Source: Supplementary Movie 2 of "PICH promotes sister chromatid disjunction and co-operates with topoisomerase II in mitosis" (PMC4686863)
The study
The authors deleted the gene for PICH, a DNA translocase, in chicken DT40 B-cell lymphoma cells. They examine chromosome segregation in these cells, with and without PICH put back and with and without ICRF-193, an inhibitor of topoisomerase II (an enzyme that untangles DNA).

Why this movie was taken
To follow individual live cells through the later part of mitosis and beyond. The cells are PICH-/- and stably express H2B-GFP (green, histone, marks chromatin) and human PICH-K128A-mCherry (red, a PICH mutant without ATPase activity). In earlier work, normal PICH was seen in the cytoplasm in interphase and on mitotic chromatin, and on thin, histone-free DNA threads that histone markers do not show. Yellow is green and red overlap. Cells were arrested in prometaphase with nocodazole, then released into medium with 0.1 µM ICRF-193. Time-lapse on a DeltaVision microscope, 100x objective; single panel, 12 frames, 200 by 200 pixels. Frame interval and scale are not given for the file.

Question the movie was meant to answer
How do the chromatin and the red-labelled protein behave as a cell goes on from mitosis under this treatment, and what state does the cell end in?

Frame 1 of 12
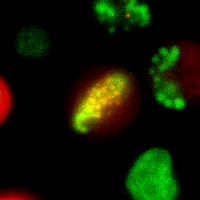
The central cell is in mitosis, with condensed chromosomes gathered into a broad band that looks like a metaphase plate seen edge-on; the sister chromatids have not separated. Before sisters can part, cohesin must be cleaved and topoisomerase II must remove the remaining DNA intertwines, mostly at centromeres and repeats. In other work, PICH binds the stretched, histone-free DNA that stays linked in anaphase; in human cells its ATPase was needed to prevent bulky chromatin bridges, though apparently not to clear the thin threads (PMC3401297). This cell has only ATPase-dead PICH, and ICRF-193 is now limiting topoisomerase II, so the experiment asks how far a mutant that binds but cannot translocate lets the chromatids come apart.

PICH-K128A already coats the H2B-marked chromatin broadly, with only a weak pool in the surrounding cytoplasm, so chromatin binding survives loss of ATPase activity. Spread along the arms is what ATPase-dead PICH does in human cells, where the normal protein concentrates at centromeres (PMC3401297). The small, brighter patches may still include centromeres, but no marker confirms this. One end of the chromatin curls out of the band, perhaps chromosomes still aligning after nocodazole release.

The neighbours vary: one has a smooth interphase nucleus, one a lobed, fragmented-looking nucleus with PICH-K128A in the cytoplasm beside it, possibly after an earlier failed division, and an upper one has condensed, clumped chromatin with a single bright PICH-K128A focus. Expression of the mutant also differs widely between cells.

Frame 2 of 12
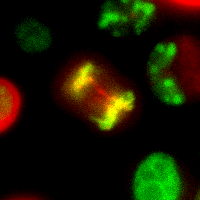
The cell has entered anaphase: its single plate has become two chromatin masses drawn toward opposite poles, and the cell has lengthened along that axis. Cohesin must therefore have been cleaved on most chromosomes, and enough entanglement removed for the bulk of the sister chromatids to part despite ICRF-193.

Some DNA evidently remains linked. A PICH-K128A thread runs between the two masses with no more H2B along it than in the faint midzone haze around it, which fits an ultrafine bridge, DNA stretched by the spindle until it is largely free of nucleosomes. The mutant can thus bind such DNA without its ATPase; whether the link can be resolved is still open. The thread meets a PICH-rich knob protruding from one mass, possibly a centromere or other tethered locus under tension. It looks thicker in places, so it may be several threads bundled together.

One mass also trails an H2B-positive projection into the midzone, probably lagging or still-entangled chromosome arms. The cell is only about a tenth narrower between the masses than over them, so furrowing is at most just beginning.

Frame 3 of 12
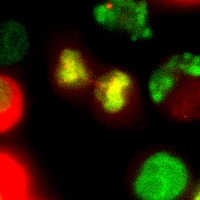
The cell has moved into cytokinesis with its sister DNA apparently still joined. The weak cytoplasmic PICH-K128A signal now outlines two lobes with a waist between them, so the cleavage furrow, presumably driven by an actomyosin ring, is ingressing between the chromatin masses. It has gone only part of the way: the waist is still roughly three quarters as wide as the lobes, though blur may hide a narrower neck.

A short strand of PICH-K128A still crosses that waist, with little H2B in it. The link seen in anaphase has therefore probably persisted, leaving unresolved DNA in the path of division, although a small gap or a break outside the focal plane cannot be excluded. Both chromatin masses reach toward the strand: one tapers to a point and the other has a dimmer H2B-positive extension beside the furrow. This fits chromatin held back by a tether, though early decondensation could contribute.

The masses are otherwise more compact, and the earlier trailing projection is no longer distinct. PICH-K128A remains on the chromatin, so its interphase redistribution to the cytoplasm has not yet happened. Completed abscission is not shown.

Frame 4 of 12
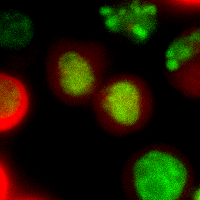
The daughters are leaving mitosis: their chromatin is decondensing into two rounded, oval nuclei, with H2B dimmer and more even than in the compact masses before. Nuclear envelopes have probably begun to re-form around them, though no envelope marker shows this. The furrow has deepened too, the waist now being little more than half as wide as the lobes.

PICH-K128A has lost most of its bright patches on chromatin while the surrounding cytoplasm has brightened, which fits release as mitotic kinase activity falls. Exit is incomplete: both nuclei still hold about 1.7 times as much PICH-K128A as the cytoplasm around them, unlike the smooth interphase neighbour, whose nucleus has less than its cytoplasm. In human cells, normal PICH leaves chromatin before it decondenses, whereas ATPase-dead PICH stays on decondensing chromatin far longer (PMC3401297). The same late release would explain the signal here, though some protein could also have been enclosed as the nuclei formed.

The thread across the waist is no longer visible. The linking DNA may have been resolved or broken, but it could also have lost its PICH coat or left the focal plane. One nucleus keeps a dim bulge facing its sister, possibly a remnant of the tethered chromatin. The daughters still touch at the furrow, so abscission remains unproven.

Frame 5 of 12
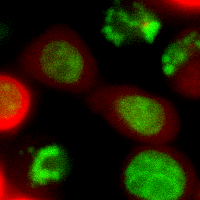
The daughters are settling into early G1 and pulling apart. Their nuclei now lie much farther from each other, and each has enlarged and dimmed in H2B, as expected when chromatin decondenses and nuclei swell by import.

PICH-K128A continues to shift out of the nuclei: nuclear and cytoplasmic levels are now about equal, and the cytoplasm is slightly brighter. The mutant can therefore leave chromatin without its ATPase, but its clear presence in nuclei that have already decondensed agrees with the slow release of ATPase-dead PICH in human cells (PMC3401297). Without a frame interval or normal PICH beside it, the delay cannot be measured here. Loss of mitotic phosphorylation and exclusion by the new envelope probably drive what release there is.

Both cells taper toward each other and still meet at a faint, narrow neck, probably a stretched intercellular bridge, so abscission remains unproven. No PICH-K128A thread or H2B strand is visible in it, and the nuclei have separated freely, which argues against a strong persisting tether but not against fine, uncoated DNA or earlier breakage. One nucleus keeps only a dim edge facing its sister.

Nearby, a cell with condensed, C-shaped chromatin has come into view, possibly in prometaphase.

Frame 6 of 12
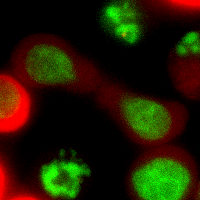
The daughters' separation is no longer clearly heading toward abscission. Their nuclei have moved still farther apart, yet the neck between them looks wider and is filled more evenly with cytoplasmic PICH-K128A, so the two cytoplasms appear to remain continuous. The furrow may be relaxing as both cells stretch, although a shift of the bridge into focus could also widen it.

Each nucleus is now drawn out toward its sister, one to a distinct corner and the other to a dimmer edge. This weakens my earlier reading that they had separated freely: fine DNA without its PICH coat may still link them and pull on the nuclei. Cell stretching alone could also deform them, and no H2B or PICH-K128A strand crosses the neck. The mutant's nuclear share has fallen slightly further.

The neighbouring mitotic cell now shows a chromatin ring with small outlying pieces, fitting a prometaphase rosette seen end-on with unaligned chromosomes.

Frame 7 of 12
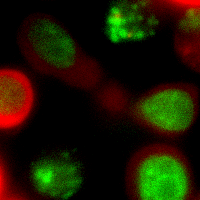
The daughters are still being pulled apart without clearly separating, and the cytoplasm linking them has become beaded. Their nuclei lie farther apart, while a rounded pocket filled with PICH-K128A sits between them, pinched on both sides. One pinch matches the earlier furrow; the other is new, beside one daughter's nucleus. That daughter has probably moved away, leaving cytoplasm behind in the bridge, although blebbing or tilt could look similar. The renewed pinching argues against my suggestion that the furrow was simply relaxing.

The nucleus beside the new constriction is now a teardrop with a faint H2B-positive tip pointing at the bridge, as hidden DNA under tension might produce, though cell shape could also squeeze it. Its sister has lost its corner and is a smooth oval, so evidence for a pull on both nuclei is weaker. No thread crosses the bridge.

A neighbour with clumped, scattered chromosomes, probably in prometaphase, carries small PICH-K128A foci, possibly centromeres.

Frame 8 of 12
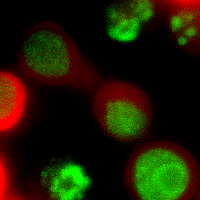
The daughters' separation has reversed: one has recoiled toward its sister, so they are probably still joined by the intercellular bridge. Its nucleus now lies much closer to its sister's, and the PICH-K128A-filled pocket and newer pinch have merged into a single rounded cell. This supports the pocket being that daughter's own cytoplasm, left behind as the cell crawled or stretched away. Bridge tension, cortical contraction or a change in crawling direction could each have brought it back.

The older furrow persists as a narrow contact where the sister tapers to a point. PICH-K128A is brighter on the recoiled side, which could mark a boundary or just a thicker cell, so this is not yet furrow regression. The teardrop tip is gone, so squeezing by the narrow neck now explains it better than a DNA pull; still, no thread is visible.

The upper neighbour's chromosomes remain condensed; their smoother, partly ring-like look here could come from rotation or a change in viewing plane, so mitotic exit is not shown. Beside it lies a cell with several separate H2B bodies and PICH-K128A in its cytoplasm, probably the lobed neighbour seen at the start, which has drifted along the edge of the view. Its bodies are best read as that same fragmented nucleus.

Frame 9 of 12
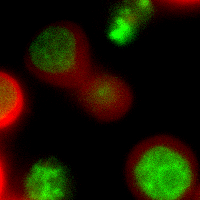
The daughters are now collapsing back together, and cytokinesis is probably failing. The recoiled cell has come closer still to its sister, and the narrow contact has broadened to about twice its previous width, with PICH-K128A cytoplasm on both sides. The brightness step that hinted at a boundary has largely gone, which fits a furrow regressing and two cytoplasms rejoining, though one cell sliding partly over the other would look similar. A shallow waist remains, so fusion is not complete. The cause is open: in other cells, bridges of unresolved DNA can end in furrow regression and binucleate progeny (PMC12217976), but no thread is visible here.

The recoiled daughter's nucleus appears faint and blurred, most likely because the cell has rolled or moved out of focus rather than lost H2B. Its sister's nucleus stays separate but has gained a corner pointing at the junction, with a trace of H2B beyond it; with a nucleus out of focus so near, that trace cannot be called a strand.

The upper neighbour still has a bright, compact chromatin clump. The lower neighbour's ring has become a dimmer, patchy mass, through decondensation, rotation or defocus.

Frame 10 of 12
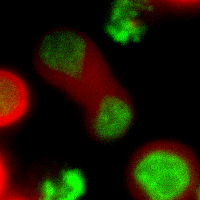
Cytokinesis has failed: the furrow has regressed and the daughters appear to share one cytoplasm, making a binucleate cell. Only a gentle waist remains, and PICH-K128A fills the broad region between the nuclei evenly, with no step or line to suggest a membrane. This makes one cell sliding over the other much less likely. The faint nucleus has regained its H2B signal, so it had been out of focus.

The nuclei remain separate at opposite ends, but one tapers to a point toward its sister, sharper than the corner it showed before, and the sister's facing side is flattened and angular. With no narrow neck around that tip, squeezing, which I favoured in frame 8, is now a weaker explanation. Fine DNA without a PICH coat could be pulling, as could the cytoskeleton of the elongated cell; no thread is visible, and H2B falls to background between the nuclei.

The lower neighbour's chromatin is now two dense clumps joined by dimmer H2B, so frame 9's apparent decondensation was probably defocus or rotation; this could be a bridged anaphase or a tilted ring. The upper neighbour's chromosomes remain condensed and clumped, with a PICH-K128A focus.

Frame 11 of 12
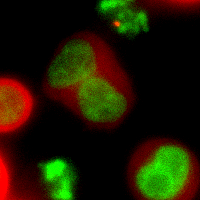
The binucleate cell is rounding up and its two nuclei have been brought together, confirming that the failed division left both genomes in one cell. One continuous outline of PICH-K128A cytoplasm now encloses both, with only a slight taper and no furrow. The nuclei meet where their facing sides narrow, and H2B signal runs across the junction without a visible gap. PICH-K128A is also higher at that junction than inside either nucleus, so some cytoplasm lies between or above them. They could be joined by a chromatin bridge, pressed together, or overlapping in depth; without an envelope marker, nuclear fusion cannot be claimed.

Contact at these narrowed sides fits a residual DNA link, but shortening of the cell, or microtubules gathering the nuclei, could also do this. No PICH-K128A thread is seen. Both nuclei look larger than before, but their summed H2B signal has risen as well, so this is probably a shift into focus rather than further decondensation.

The upper neighbour's chromosomes remain clumped beside a bright PICH-K128A focus. The lower neighbour's two dense clumps have not clearly moved apart, which weakens the anaphase reading.

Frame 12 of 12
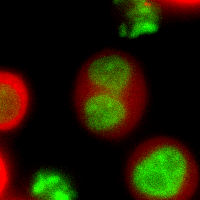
The failed division has settled into a single rounded binucleate cell, probably a tetraploid cell in G1. Its PICH-K128A cytoplasm has a smooth, slightly oval outline, with no trace of the old furrow. The two nuclei lie close together but distinct: cytoplasm wedges deeply between them on one side, so frame 11's broad contact was not nuclear fusion.

On the other side, one nucleus still tapers toward its sister, and H2B signal spans the gap, weaker than in the nuclei. PICH-K128A is nearly as high there as in open cytoplasm, so H2B and cytoplasm overlap in depth at that spot. The taper has now outlasted both the narrow neck and the cell's elongation, which keeps a residual chromatin link possible, but a nuclear tip lying above or below focus would look the same. The sister is a smooth oval.

The mutant thus bound a bridge-like thread in anaphase, then became mainly cytoplasmic, but cytokinesis failed. Unresolved DNA is a plausible cause, though this one cell cannot separate the effect of ICRF-193 from loss of PICH ATPase activity. Both mitotic neighbours keep condensed, clumped chromosomes without clear anaphase.

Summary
This system couples DNA separation to cell division: sister chromatids must be disentangled before the furrow can safely seal. Here topoisomerase II is inhibited and the only PICH lacks ATPase activity. No frame interval is given, so times are frame numbers. In frame 1, PICH-K128A coats the chromosomes of a plate-like mitotic cell. By frame 2 most chromatids have parted, but a largely H2B-free PICH-K128A thread joins the two masses. In frame 3 a furrow is partly ingressed with a strand still crossing it. From frame 4 the furrow deepens, the nuclei re-form and the thread is no longer visible. The mutant leaves the nuclei gradually: about 1.7 times the cytoplasmic level in frame 4, equal in frame 5, and lower from frame 6. The daughters stretch far apart through frame 7 without proven abscission. They recoil in frame 8, their junction doubles in width in frame 9, and by frame 10 they appear to share one cytoplasm. The nuclei come together in frame 11, and by frame 12 the cell is rounded and binucleate, probably tetraploid.

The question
The movie answers this partly. The end state is clear: chromatin segregated in bulk, but cytokinesis failed and left a binucleate cell (frames 9–12). The protein's behaviour is also fairly clear. PICH-K128A bound mitotic chromatin (frame 1) and a bridge-like thread (frames 2–3), so binding needs no ATPase. It then became mainly cytoplasmic (frames 4–7), so release is possible without ATPase, but the signal left in decondensed nuclei fits the delayed release known for ATPase-dead PICH in human cells (PMC3401297). What the movie does not show is why division failed. The thread may have been resolved, broken, uncoated or out of focus by frame 4, so persistent DNA is plausible but unproven. A companion movie shows a PICH-/- cell labelled only with H2B, under the same drug, also rejoining into a binucleate cell, so the mutant protein is not needed for that outcome. That cell had a bulky H2B bridge in anaphase, whereas this one had a PICH-coated thread; one cell of each cannot establish a difference. Neither movie separates ICRF-193 from loss of PICH activity.

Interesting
1. Division failed late, after the furrow had narrowed to a thin neck and the daughters had moved far apart (frames 5–8). The intercellular bridge, rather than furrow ingression, may be the weak step; the companion PICH-/- cell also looked like two separate daughters before rejoining. Elsewhere, unresolved bridges can end in furrow regression (PMC12217976). I am fairly sure of the sequence, not the mechanism. A membrane dye with midbody and septin markers would show whether the bridge ever matured; Aurora B inhibition would test whether an abscission checkpoint delayed it.

2. One nucleus tapers toward its sister in frames 9–12, outlasting the narrow neck, with H2B signal between them in frames 11–12. A residual chromatin link could do this, as could cytoskeletal pulling or overlap in depth, which the strong PICH-K128A signal in the same gap makes likely; my confidence in a link is low. Z-stacks with lamin or BAF markers, laser cutting and microtubule depolymerisation could distinguish these.

3. The upper neighbour keeps clumped chromatin, often with a PICH-K128A focus, from frame 1 to the end. This could be prolonged mitosis with entangled centromeres, or cell death; my confidence is low. Another companion movie shows PICH-K128A bodies inside some G1 nuclei, yet none stands out in this cell's nuclei once they have cleared, at least in this plane. Centromere, cyclin B and caspase reporters would classify the neighbour; z-stacks would test for bodies.

